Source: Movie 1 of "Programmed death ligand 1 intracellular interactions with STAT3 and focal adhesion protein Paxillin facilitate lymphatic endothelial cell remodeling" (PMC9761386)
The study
The authors use SVEC4-10, a mouse lymphatic endothelial cell line, stably transduced with GFP-tagged PD-L1, either wild type (Pdl1) or with three cytoplasmic residues (TSS) changed to AAA (Pdl1 CyMt). They test whether this motif matters for cell behaviour with and without the cytokines IFNα and TNFα.

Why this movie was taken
It belongs to a set of eight comparing the two cell lines after a scratch wound under vehicle, IFNα, TNFα or both. Movies 1 and 2 are the vehicle (no cytokine) pair; this one is most likely the wild-type Pdl1 line, though the caption does not say so. A confluent monolayer was scratched with a pipette tip and given medium containing SiR-actin (100 nM), a live-cell F-actin probe, imaged in the Cy5 channel and shown in grey; brighter means more probe signal. Single panel, 10× objective, one frame every 10 min according to the methods. No clock or scale bar is visible in the frames supplied.

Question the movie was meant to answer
What do the cells and their F-actin do over time after scratching, without added cytokine?

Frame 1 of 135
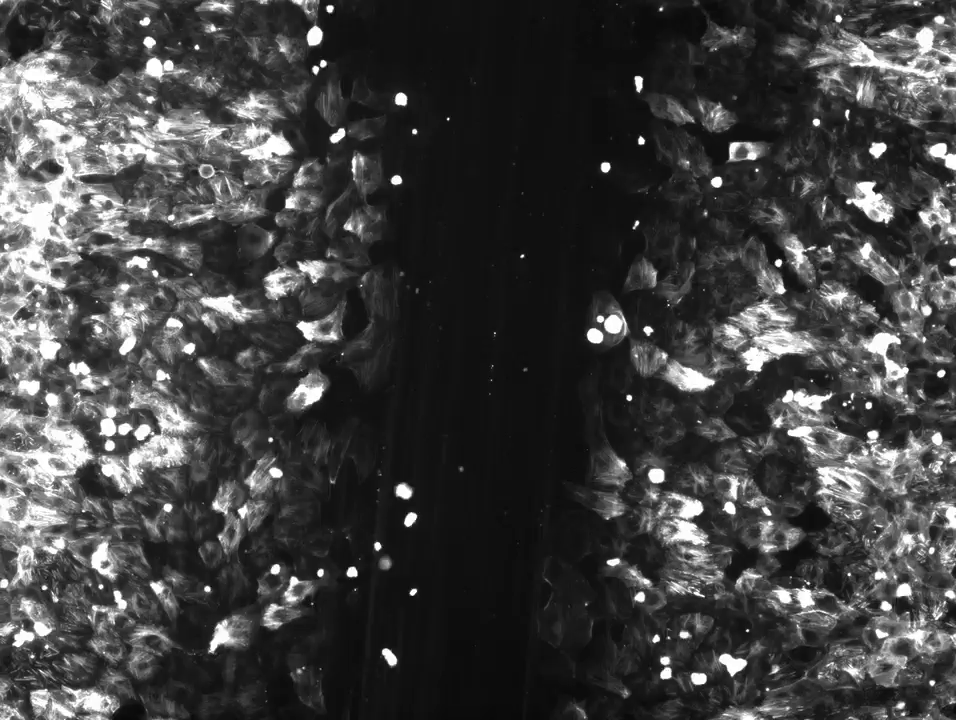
This is a sheet of mouse lymphatic endothelial cells that has just lost a strip to a pipette tip. Endothelial cells normally hold each other through junctions linked to cortical actin, and they grip the substrate through focal adhesions, where contractile stress fibres end. In other endothelial sheets, losing neighbours on one side frees edge cells to polarise: Arp2/3-driven actin branching pushes lamellipodia into the gap, while myosin pulls on stress fibres and on followers. The experiment asks how this proceeds without added cytokine, as a baseline for testing whether the PD-L1 cytoplasmic TSS motif alters migration. SiR-actin reports F-actin only; PD-L1 itself is not seen here.

The wound is still open, with almost no attached cells between its margins. Many cells behind the edge carry parallel stress fibres, so the sheet is adherent and probably under tension. Cells along the ragged margins are mostly dimmer, some isolated by small gaps, and few show a clear actin-rich leading edge, suggesting that migration has barely begun. Their dimness could mean less F-actin, thinner spreading or incomplete probe uptake. The compact, very bright bodies on the sheet and in the wound are probably rounded, damaged or dying cells and debris, though some within the sheet could be mitotic.

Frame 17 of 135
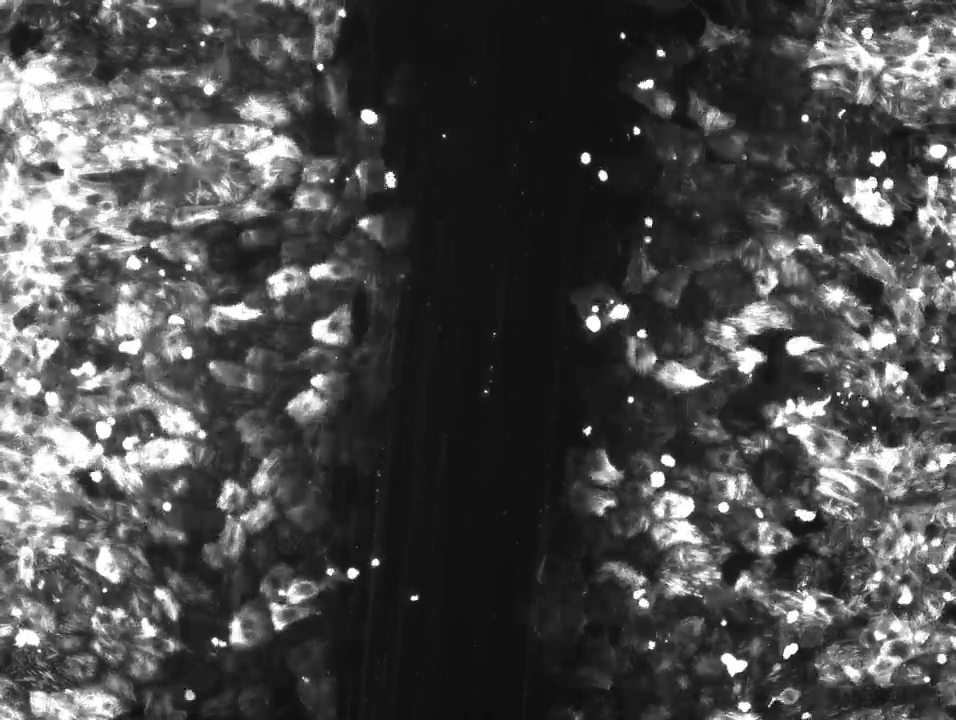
About 2.2 h in (roughly one frame in five is a repeat and adds no time), the sheet is reorganising more than it is migrating. The wound remains wide open: a few dim edge cells on both sides have spread slightly into it, while others, on the lower right margin, have drawn their thin extensions back into shorter, brighter bodies. Edge cells are thus probably still balancing protrusion against myosin contraction, with no coordinated advance yet.

Behind the left margin, a follower pulls into an actin-rimmed ring within 10 min, leaving a bare pocket. It stays round for about an hour, then flattens as the pocket refills. Mitosis or a transient loss of adhesion would fit; no clear daughters can be made out.

Behind the right margin, a cell in a stress-fibre-rich cluster held its shape for most of the interval, then pulled in to a bright teardrop, opening a cell-free gap on its wound-facing side. Abrupt shortening after a long static phase suggests that adhesions or junctions gave way under tension; early death or detachment is also possible. Its brightness may reflect compaction rather than new F-actin.

Most bright bodies lying free in the wound vanished early, supporting loose cells or debris. Stress fibres look less distinct, but image softening prevents reading this as disassembly.

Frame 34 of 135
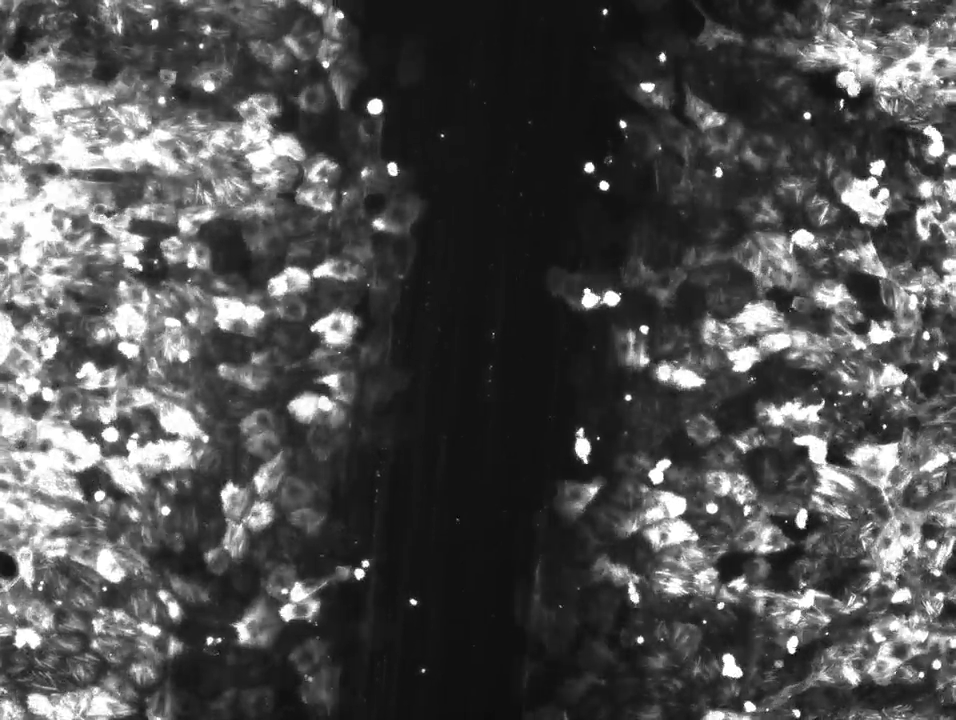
Followers keep rounding up while a few edge cells begin to probe the wound, so closure at about 4.5 h is still local. On the right margin, one dim edge cell pushes a broad, thin protrusion into the gap, and a left-margin cell spreads slightly; Arp2/3-driven lamellipodial growth is the likely engine. Lower on the right margin, one edge cell compacts stepwise into a small isolated body, while its neighbour spreads beside it, probably freed from a contact.

Far behind the upper right margin, a stress-fibre-bearing follower draws in its ends and becomes a sphere within about 20 min, ringed by bare substrate. It stays round for about 90 min, then stretches, furrows and splits into two lobes in the last 20 min. That sequence is what mitosis followed by cytokinesis looks like; a failing adhesion alone would not cut the cell in two.

Closer to the wound, a long stress-fibre-bearing cell stays spread for over an hour, rounds into a ring within about 20 min, then collapses to a crescent. Such speed fits actomyosin contraction after adhesion failure or entry into mitosis, though early death is possible. The earlier teardrop cell instead re-elongated toward the wound, so its shortening was probably reversible contraction, not death. Stress fibres are distinct again in many followers, arguing against general disassembly.

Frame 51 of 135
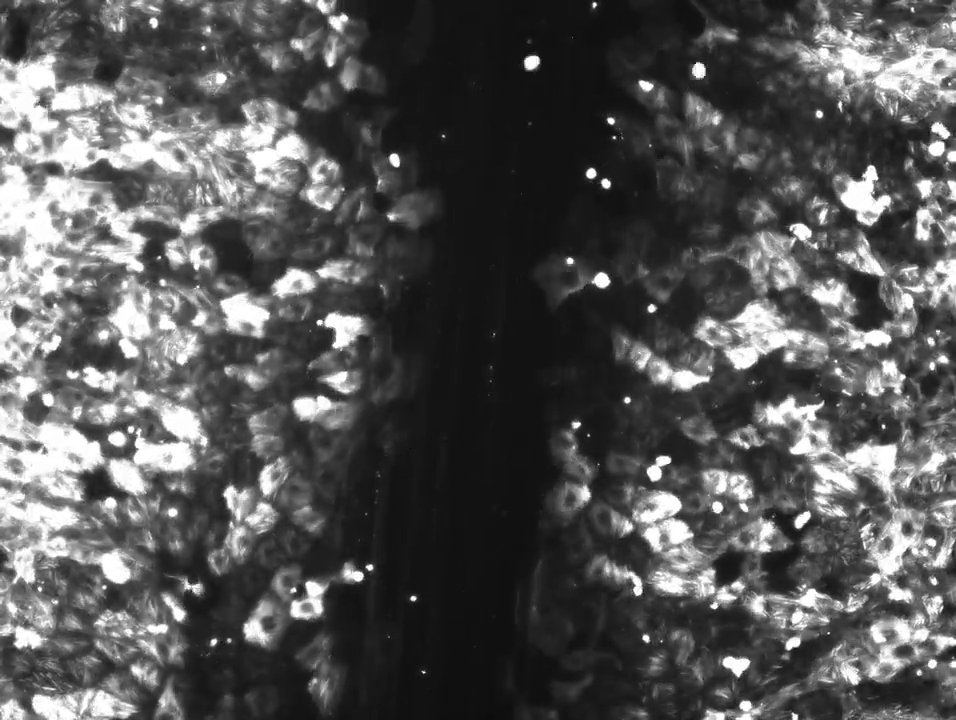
Followers complete divisions and recover their spread shape, and both margins edge inward, though the wound is still far from closed at about 6.7 h. The left-margin cell seen spreading earlier extends further, cells above it shift inward, and the opposing right-margin cell grows angular protrusions, probably through continued Arp2/3-driven growth.

The two lobes behind the upper right margin flatten side by side within about an hour, as daughters would. Near the wound on the same side, a striped cell rounds into a ball within about 20 min, stays round for about 20–30 min, furrows, and separates into two bodies that flatten into two neighbouring cells, the wound-facing one dimmer. This is almost certainly a second division, although no DNA marker is present. In other cells, focal adhesions are taken apart at mitotic entry, which lets the margins retract and the cell round up [PMC9106588]; the loss of stripes here fits that.

Rounding elsewhere is also reversible. The crescent-shaped cell lengthens within an hour and merges with its stress-fibre-rich neighbours. The small isolated edge body stretches, then thins and dims against the cell below it. Both were therefore alive, which argues against the death I allowed for the crescent; the dimming is probably re-spreading.

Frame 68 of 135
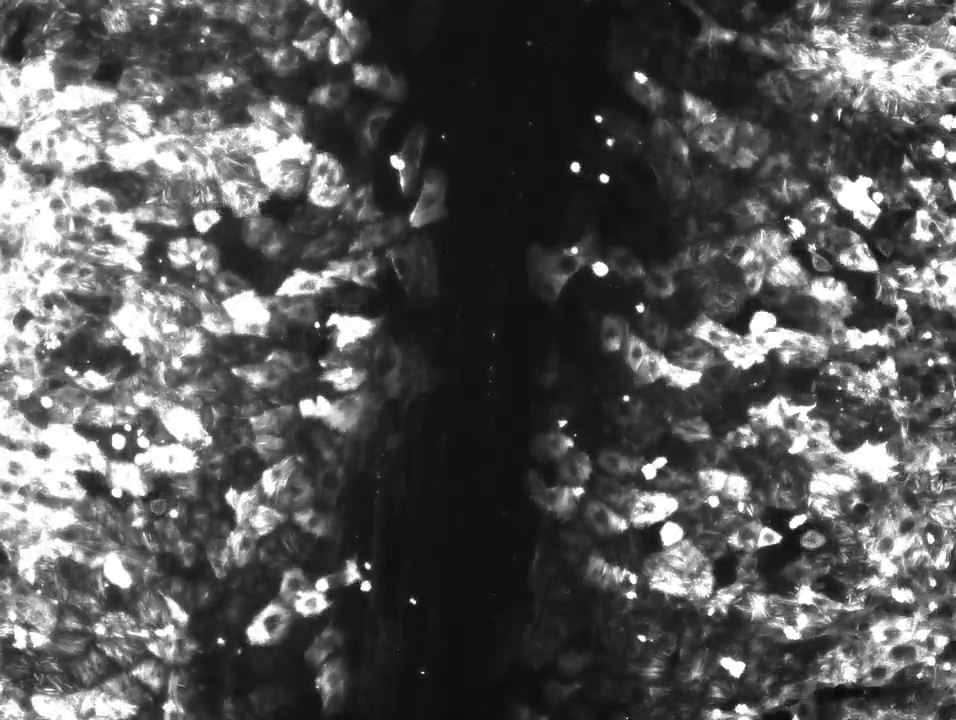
The sheet keeps creeping inward at about 9 h while followers on both sides let go of their surroundings and round up. At the upper left margin, edge cells lengthen along the wound instead of straight across it, while the cell below them spreads thinly. The opposing right-margin cell and the group lower on that side broaden into the gap, probably by lamellipodial growth. The gap narrows only slightly, so protrusion is still uncoordinated.

Behind the left margin, two dim, flat followers shrink one after the other within about 20 min and expose a bare pocket. The upper one becomes an actin-rimmed ring, pinches after about 30 min and leaves two dim bodies that flatten, which probably means it divided. The lower one loses its outline, by thin re-spreading or breakdown, and the pocket is soon thinly filled again.

Behind the right margin, one of a bright pair rounds into a ball within about 10 min and stays round for at least 50 min, while the striped cell beneath spreads out, perhaps into the vacated space. Nearby, one cell shortens into a teardrop, then a neighbour with radiating actin shrinks to a small ring within the last 20 min, leaving bare substrate. Losing one cell may shift load onto the next. Contraction after adhesion loss fits these; the ball could also be mitotic or dying, since no division or re-spreading has followed yet.

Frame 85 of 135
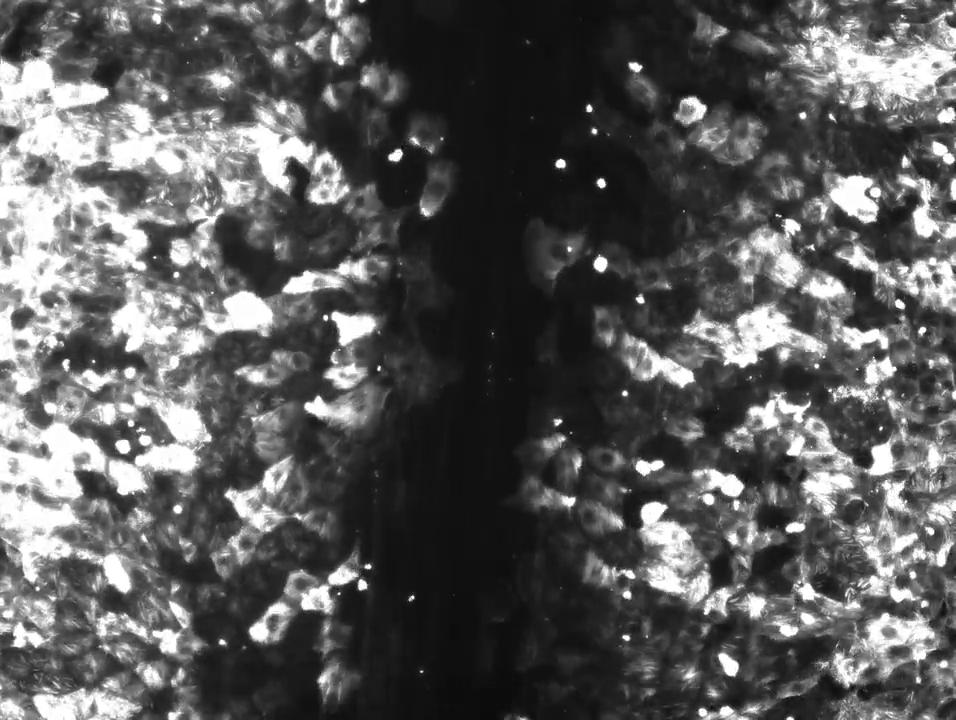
At about 11.3 h the followers are still cycling between rounding and re-spreading, while the edges gain ground mainly at mid-wound, where dim left-margin cells spread and the gap narrows by roughly an eighth. Behind the right margin, the ball left unresolved earlier re-spread onto the striped cell over about an hour, so it was alive; no furrow is visible. Its partner above held its spread shape until about 40 min ago, then rounded up in turn. Separately, behind the upper right margin, a stress-fibre-bearing follower has pulled into an actin-rimmed ring within the last 10 min.

The teardrop cell has also lost its compact shape, probably by re-spreading. The small ring faded within an hour and cannot be followed further, so it may have spread thinly or detached. To their right, a star-shaped, actin-rich cell stayed anchored for over an hour, then drew in quickly and opened a gap on its wound-facing side. Such abrupt release fits adhesions or junctions failing under actomyosin tension.

At the wound, the lower right group extends a pointed protrusion, but an elongated upper-left edge cell shortens, leaving bare space behind it. Local retraction thus offsets local protrusion, which may help explain slow closure.

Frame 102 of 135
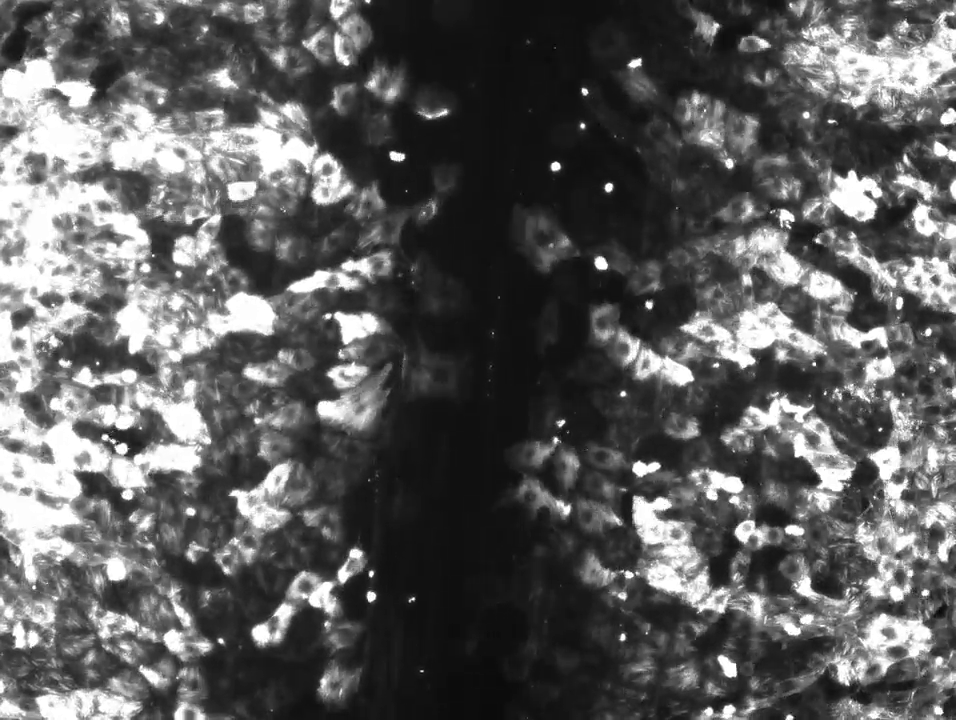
At about 13.5 h, the sheet is adding cells and closing small holes faster than it closes the wound. Behind the upper right margin, the follower that had just ringed up becomes a ball, furrows about 50 min after rounding and separates into two bodies that flatten side by side within another hour. No DNA is marked, but furrowing and paired re-spreading make this a division. The rounded partner lower on that side instead regains an angular, spread shape over about two hours, with no furrow seen.

At the upper left margin, an elongated edge cell rounds within about 10 min, stays compact for about 40 min, then parts into a dim, flat body facing the wound and a smaller, brighter one behind. This probably means that an edge cell also divided, which would take it out of migration for about an hour; breakdown is less likely but not excluded.

Behind the upper left margin, a bright follower and its neighbour sealed the bare gap between them within about an hour, probably by spreading until junctions could re-form. A cell behind them then compacted into a bright block.

At mid-wound, dim, flat left-margin cells spread slightly further in, while a fan-shaped cell behind them strengthened stress fibres pointing toward the wound. Thin protrusion ahead and tension behind would fit followers pulling against, or along with, the edge.

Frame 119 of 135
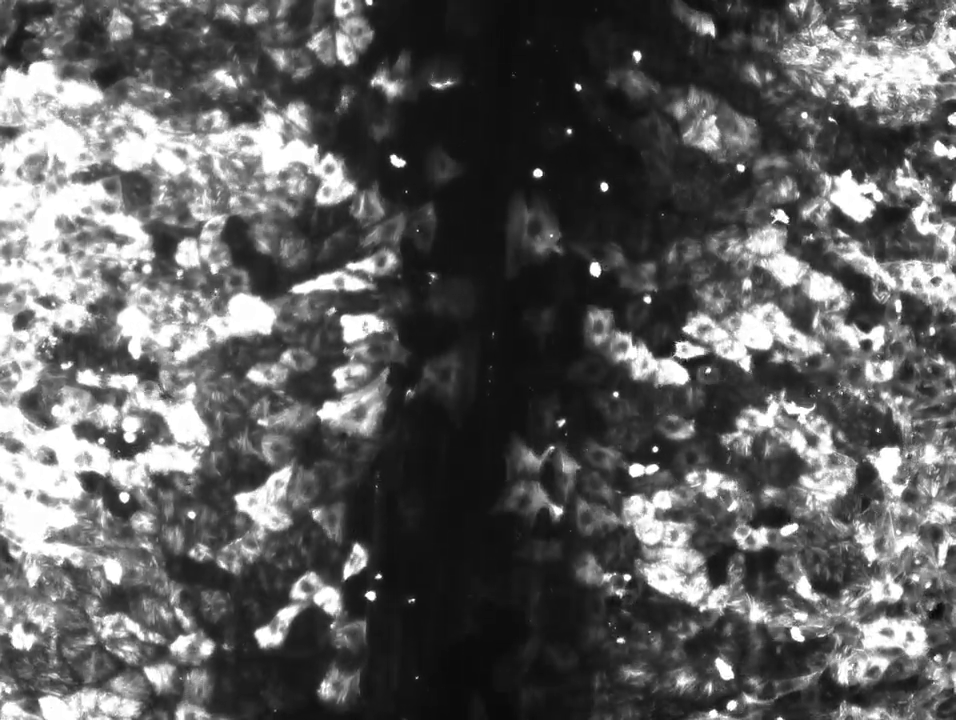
At about 15.8 h the leaders are still working largely as individuals, yet the mid-wound gap narrows by roughly a fifth. There, the dim left-margin cell becomes triangular and pushes further in, consistent with lamellipodial advance, and another thin cell above it also pushes ahead. The two bodies left by the rounded upper-left edge cell both persist and spread as separate cells, which strengthens the case that it divided. The opposing right-margin cell instead lengthens along the wound. In the lower right group, edge cells turn angular around an oval gap with actin-rich borders. The gap was already open and shrinks only slightly, suggesting that they still pull on each other as they spread.

Behind the upper right margin, one cell rounds within about 10 min, furrows about 50 min later and parts into two bodies that flatten into dim neighbours: very probably another division. The bright block behind the upper left margin pinches from both sides after about 50 min and then flattens, so it was alive and may have divided as well.

In the last 20 min, another cell behind the right margin shrank into a small, spiky body beside bare substrate. The spikes are probably retraction fibres, left where adhesions held while the cell body contracted.

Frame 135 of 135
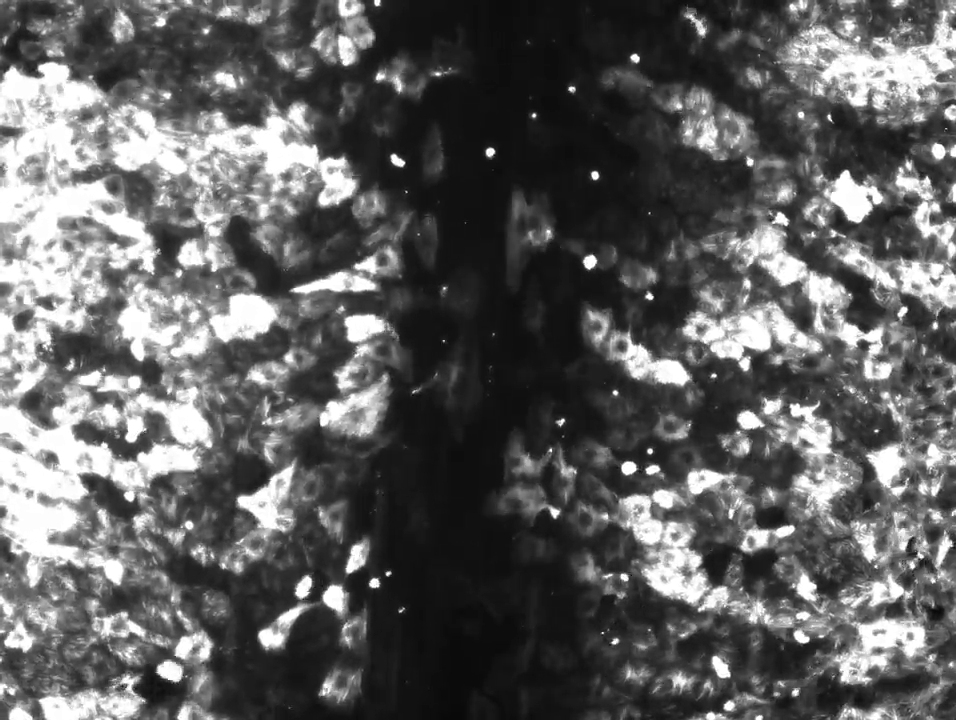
At about 18 h the wound is still open, and leaders are reshaping more than advancing. The triangular mid-wound cell narrows and lengthens along the gap, as does a thin cell above it, while the opposing right-margin cell stays elongated the same way. The overall gap barely changes, so they have probably lost a stable front facing the wound, perhaps steered by scratch-altered substrate.

The lower right group narrows its oval gap by about a quarter but does not seal it, so pulling still roughly balances spreading there. Behind the right margin, the small spiky body sends out thin processes, then flattens into the cells beside it within about an hour. Surviving retraction fibres may have guided its re-spreading. Cells in the arc below instead compact, one into a bright body. At the lower left, one cell rounds within about 10 min, stays round for about 40 min and is oval with a slight notch at the end, so it may be about to divide. A neighbour contracts beside bare substrate; its fate is unresolved.

Without added cytokine, then, this sheet shows repeated rounding, some of it ending in division and some in simple re-spreading, but little coordinated closure; PD-L1's role needs the paired movie.

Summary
Wound closure in this lymphatic endothelial sheet depends on edge cells spreading into the gap while the sheet behind keeps contracting, dividing and re-spreading. Right after scratching, many followers carried stress fibres, but few edge cells showed an actin-rich front. By about 2–4.5 h, single edge cells were spreading thinly into the gap, probably by Arp2/3-driven lamellipodia, while others retracted. By 9 h, both margins had crept inward unevenly. From 11 to 13.5 h, one edge cell shortened and another rounded and probably divided as flat mid-wound cells gained ground, and a follower's stress fibres pointed toward the wound. By 18 h, leaders came close at mid-wound, where the cell-free strip had narrowed by about half or more, while the upper and lower wound narrowed less and several leaders lay lengthwise. Throughout, cells rounded abruptly. At least three followers, near 4.5, 5.7 and 12 h, furrowed and re-spread as two, and others probably did so too. Other cells shortened and re-spread as one, which fits adhesion release under tension. Myosin, junctions, DNA and PD-L1 were not imaged.

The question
Without added cytokine, the cells narrow the wound slowly and unevenly but do not close it by 18 h. (The file repeats about every fifth frame, so its 135 frames hold 109 time points at 10 min each.) Leaders are dim, flat and loosely connected, while followers are F-actin-rich and repeatedly round and re-spread. The movie answers the descriptive question partly. Frames 1, 34, 68, 102 and 135 clearly show uneven narrowing, and frames 119 and 135 show the closest approach at mid-wound. F-actin amount is less certain: followers brighten steadily after frame 1, but probe uptake and growing saturation could contribute, and fibres are often too soft to follow. One movie, whose genotype is inferred, cannot show what the TSS motif or the cytokines do.

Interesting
First, much of the rounding is cell division. Cells lose their stress fibres, become a ball within about 10–20 min, furrow after roughly 30–90 min and flatten as two cells (frames 20–41, 37–51 and 84–100; very probably also 102–113). In other cells, focal adhesions are dismantled at mitotic entry, allowing rounding [PMC9106588]. I am confident of the furrows and paired re-spreading, less so that every rounding is mitotic: teardrop, star-shaped and spiky cells contracted without furrowing. An H2B reporter would count the divisions and a paxillin reporter would show where adhesions fail without one. An upper-left edge cell probably divided too (frames 89–111), so division may temporarily remove leaders from migration.

Second, leaders stay dimmer than followers from frame 1 to frame 135. They may hold less F-actin, or simply be thinner or retain less probe. The difference is clear but its meaning is not. Phalloidin staining normalised to a volume dye would test this, as would a LifeAct reporter; the latter would also check whether SiR-actin slows migration, since natural-product-based actin probes can alter filament dynamics [PMC12684325].

Third, several leaders elongate along the wound (frames 68 and 135), parallel to faint streaks in the bare strip. Scratch grooves or damaged matrix may guide them; my confidence is low to moderate. Comparing barrier-insert gaps with scratches, on freshly coated matrix, would test it.

